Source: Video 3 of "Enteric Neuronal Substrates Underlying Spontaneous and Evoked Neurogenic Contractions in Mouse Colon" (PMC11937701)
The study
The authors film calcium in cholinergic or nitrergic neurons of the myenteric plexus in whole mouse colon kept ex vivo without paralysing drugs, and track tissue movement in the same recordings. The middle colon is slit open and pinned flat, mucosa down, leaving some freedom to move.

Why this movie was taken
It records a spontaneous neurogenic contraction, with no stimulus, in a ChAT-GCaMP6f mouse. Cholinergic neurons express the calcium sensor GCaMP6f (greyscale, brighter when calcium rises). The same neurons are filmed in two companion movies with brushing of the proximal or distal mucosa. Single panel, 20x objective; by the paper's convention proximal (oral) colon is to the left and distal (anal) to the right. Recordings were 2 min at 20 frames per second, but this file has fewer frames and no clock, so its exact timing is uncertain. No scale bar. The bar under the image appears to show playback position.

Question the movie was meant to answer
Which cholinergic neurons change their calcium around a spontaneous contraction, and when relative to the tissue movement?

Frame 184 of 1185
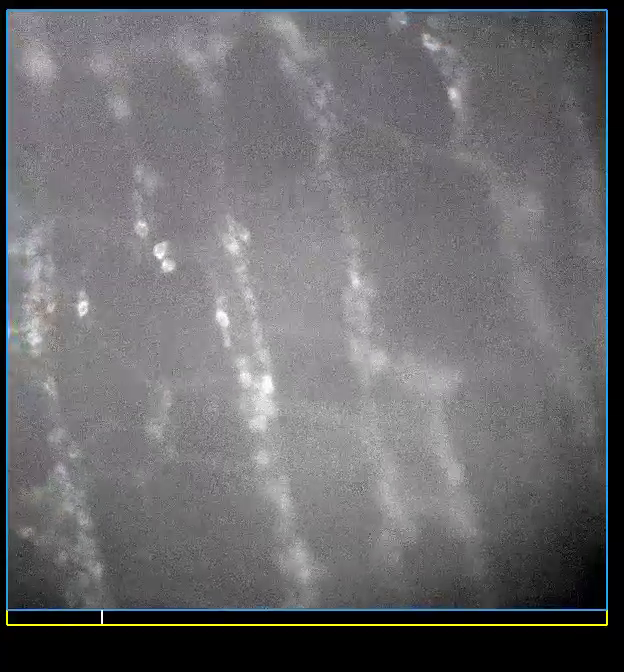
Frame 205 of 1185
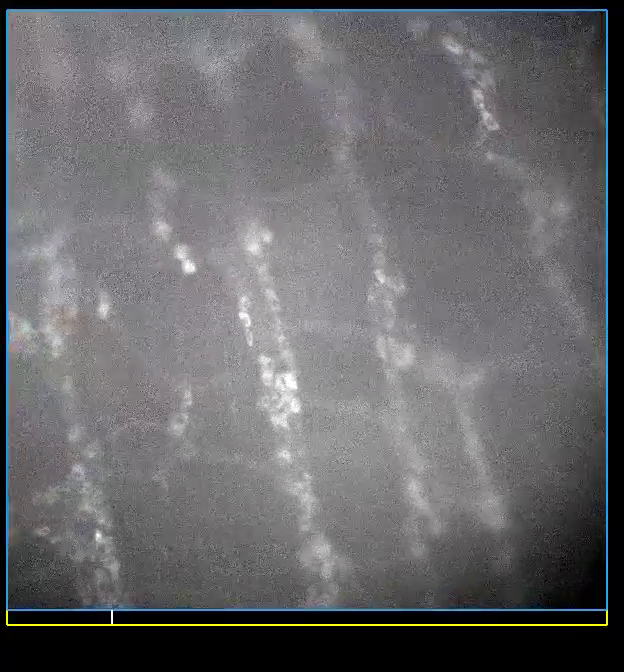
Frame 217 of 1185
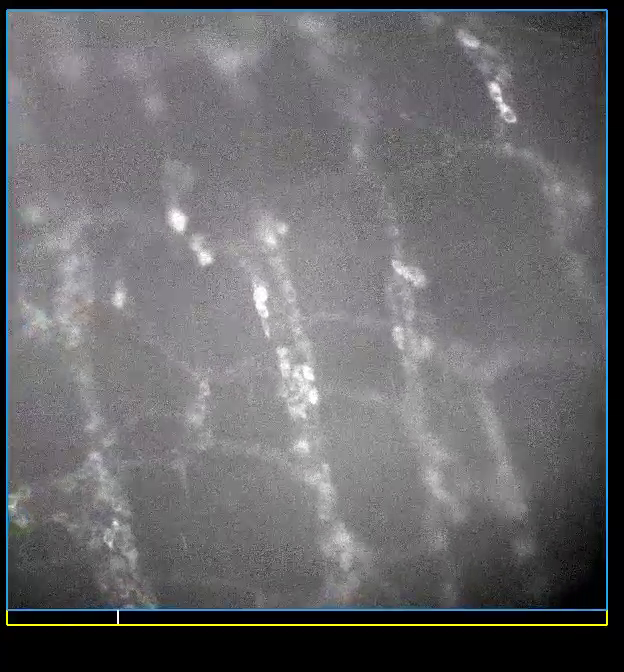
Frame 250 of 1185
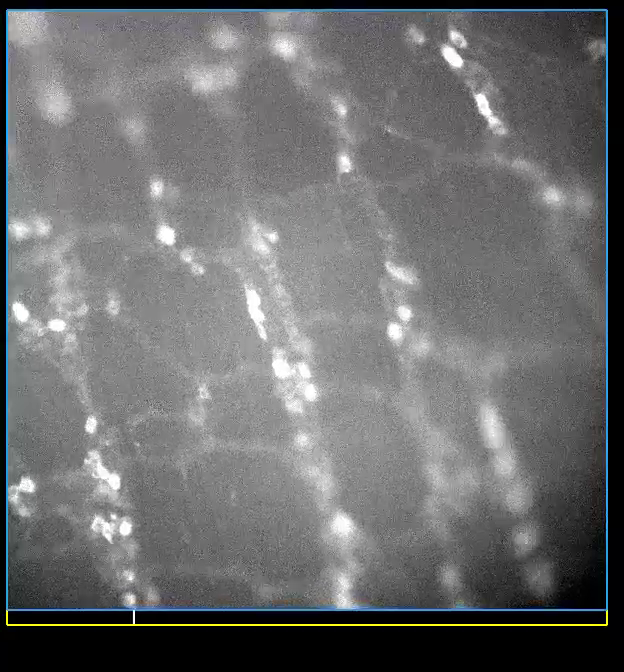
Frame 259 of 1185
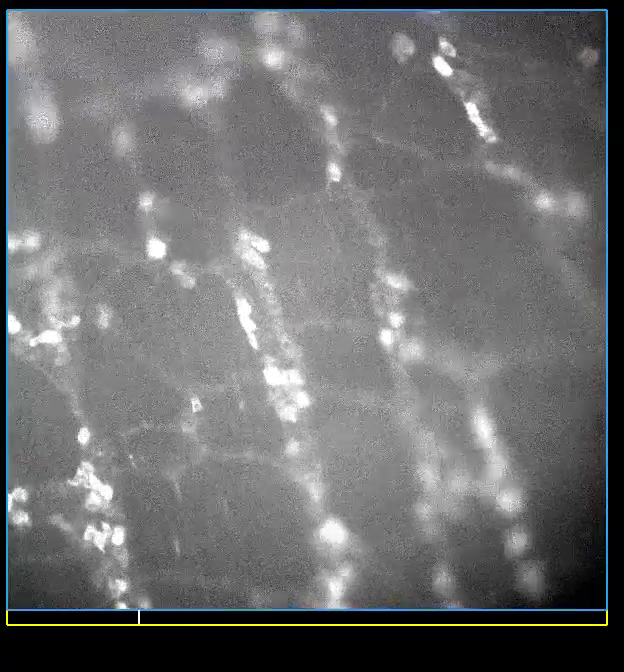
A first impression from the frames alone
Neuronal recruitment reaches the oral strands last, although the first mechanical pull comes from the oral side. Seen: central-strand somata light before and during the first circular shortening (by frames 97-184). The visible oral ganglia stay mostly dim through about 205-217, apart from one small lower cell. By 237-259 several oral somata are among the brightest. The sheet itself is pulled orally from about frame 55. Inference: if a contraction simply swept in from the oral side, oral neurons should lead. The late oral recruitment could mean ascending excitation, stretch feedback, or a longitudinal pull that does not follow the local neural sequence.

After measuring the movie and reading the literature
Left-side gut neurons light late, not last
In one spontaneous contraction of mouse colon, 12 of 14 measured nerve cells on the mouth-side edge of the picture lit up after frame 215, against 7 of 18 elsewhere, but one ganglion in the central strand (2 cells) was just as late, and no such lag was detected when the anal-side lining was brushed.

The reader asked why oral neurons light last when the first pull is toward the oral side. Two tests came out against the strong version. With ganglia as the unit there is no ordering along the gut (rho -0.21, p=0.59, n=9). And once cells risen by frame 215 are set aside, the remaining 12 oral cells are not clearly later than the other 7 (medians 248 and 227, p about 0.14, by hand).

What stands is narrower. In this one contraction 12 of 14 oral ROIs, against 7 of 18 elsewhere, reached half-rise after frame 215 (cut-off chosen after seeing the data). Pooled medians are 242 oral, 190 central and 218 anal. The main oral ganglion is in focus and dim at frames 171-205, so blur is not hiding activity then. But 'last' is wrong: the lower central ganglion (2 ROIs) rises at 261. The upper oral ganglion is outside the picture until about frame 143, so its behaviour during the pull is unknown.

The premise about the pull is weak. Between frames 55 and 131 the tissue moves left while lengthwise spacing shrinks about 10% on both sides of the centre and circular length about 5%; sustained circular shortening follows, from about 131-151. This fits the longitudinal-then-circular sequence in the paper. The muscle layer is inferred, and the paper's first movement is usually rightward.

In the companion movies of the same field, proximal brushing gives a slight lag (461 against 447 and 441), although one oral cell there is among the first. Distal brushing gives none (464 against 473 and 465). A second spontaneous movie yielded one usable oral cell, and it was early.

The simplest account, inferred, is that early and middle response types, already described and largely stable across triggers, are unevenly sampled in a small field. The figure showing these movies appears to use this oral ganglion and marks three early cells in it, which argues against its simply lacking them. A real delay between ganglia remains possible. It would not be a new kind of event: Hennig and colleagues described anal-to-oral staggered recruitment during an evoked motor complex.

What is left is a weak lead, that recruitment order may depend on the trigger, from one field and one contraction per condition, with p values that treat neighbouring cells as independent. Cause is untested. Several contractions in a wider field, compared within each response type, would settle it.

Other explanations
1. True anal-to-oral spread across ganglia, from ascending excitation or a retrograde distal pre-contraction: about 20%. For: oral vs rest p=0.0066; Hennig 2015 saw such a wave at ~130 um/s; the source reports retrograde distal pre-contractions. Against: the central CT and C2 cells fire before anal A1 and A2; C3 is late; rho near zero by ganglion; no lag after distal brushing, where a retrograde pre-contraction might be expected to favour it.
2. Stretch or deformation feedback on the oral cells: about 5%. For: most oral cells light near or after the end of the rightward rebound (frames 221-259). Against: OL-C2 spacing is nearly flat (184-191 px) over frames 185-251, so no marked local lengthwise stretch coincides. Untested: no movie uses a muscle blocker.
3. Visibility: about 10% as the main cause. OU and half of OL are out of view during much of the leftward phase, and early cells there could be missed. Defocus does not explain OL at 171-205.

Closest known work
Nearest: PMC4639702 (Hennig 2015, overlapping authors; relevant Results opened; Fig. 4 read as caption and text only). Same: mid-colon, several rows of ganglia in one field, staggered recruitment, rightmost (anal) first and leftmost (oral) last, within-ganglion delays, contraction fastest as recruitment peaks. Differs: Wnt1-GCaMP3 (neurons and glia), CMMC evoked by anal elongation, 10x; here cholinergic GCaMP6f, spontaneous, 20x, first cells central, and the lag is absent after distal brushing. Left as new: only a possible dependence of between-ganglion order on the trigger. PMC11937701 (source, opened): the subtype timing and longitudinal-then-circular sequence that explain most of this. PMC6391068, PMC3997013 and PMC7418536: search openings only, not opened.

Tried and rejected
Defocus as the cause of OL's dimness: rejected at 171-205, rings resolved while dim. A smooth gradient along the gut: cell-level rho=-0.45, p=0.011 in movie 3, but by ganglion -0.21, p=0.59 (movie 3), -0.12, p=0.77 (mmc4) and 0.12, p=0.78 (mmc5), so the cell-level value is pseudo-replicated. A lag within the later cells alone: 12 oral vs 7 others, p about 0.14 (by hand). Distal brush as a repeat: no lag detected. First full run of the three-movie analysis ran out of memory. First attempt on mmc2 had a wrong baseline window and no ROI passed; the corrected run gave one oral ROI, too few. Global display change: mean image brightness drifts from about 125 to 100 during the movie, so each ROI was measured against local background. Not run: cell-by-cell matching across movies; onset compared within authors' subtypes; more contractions per condition (not available).

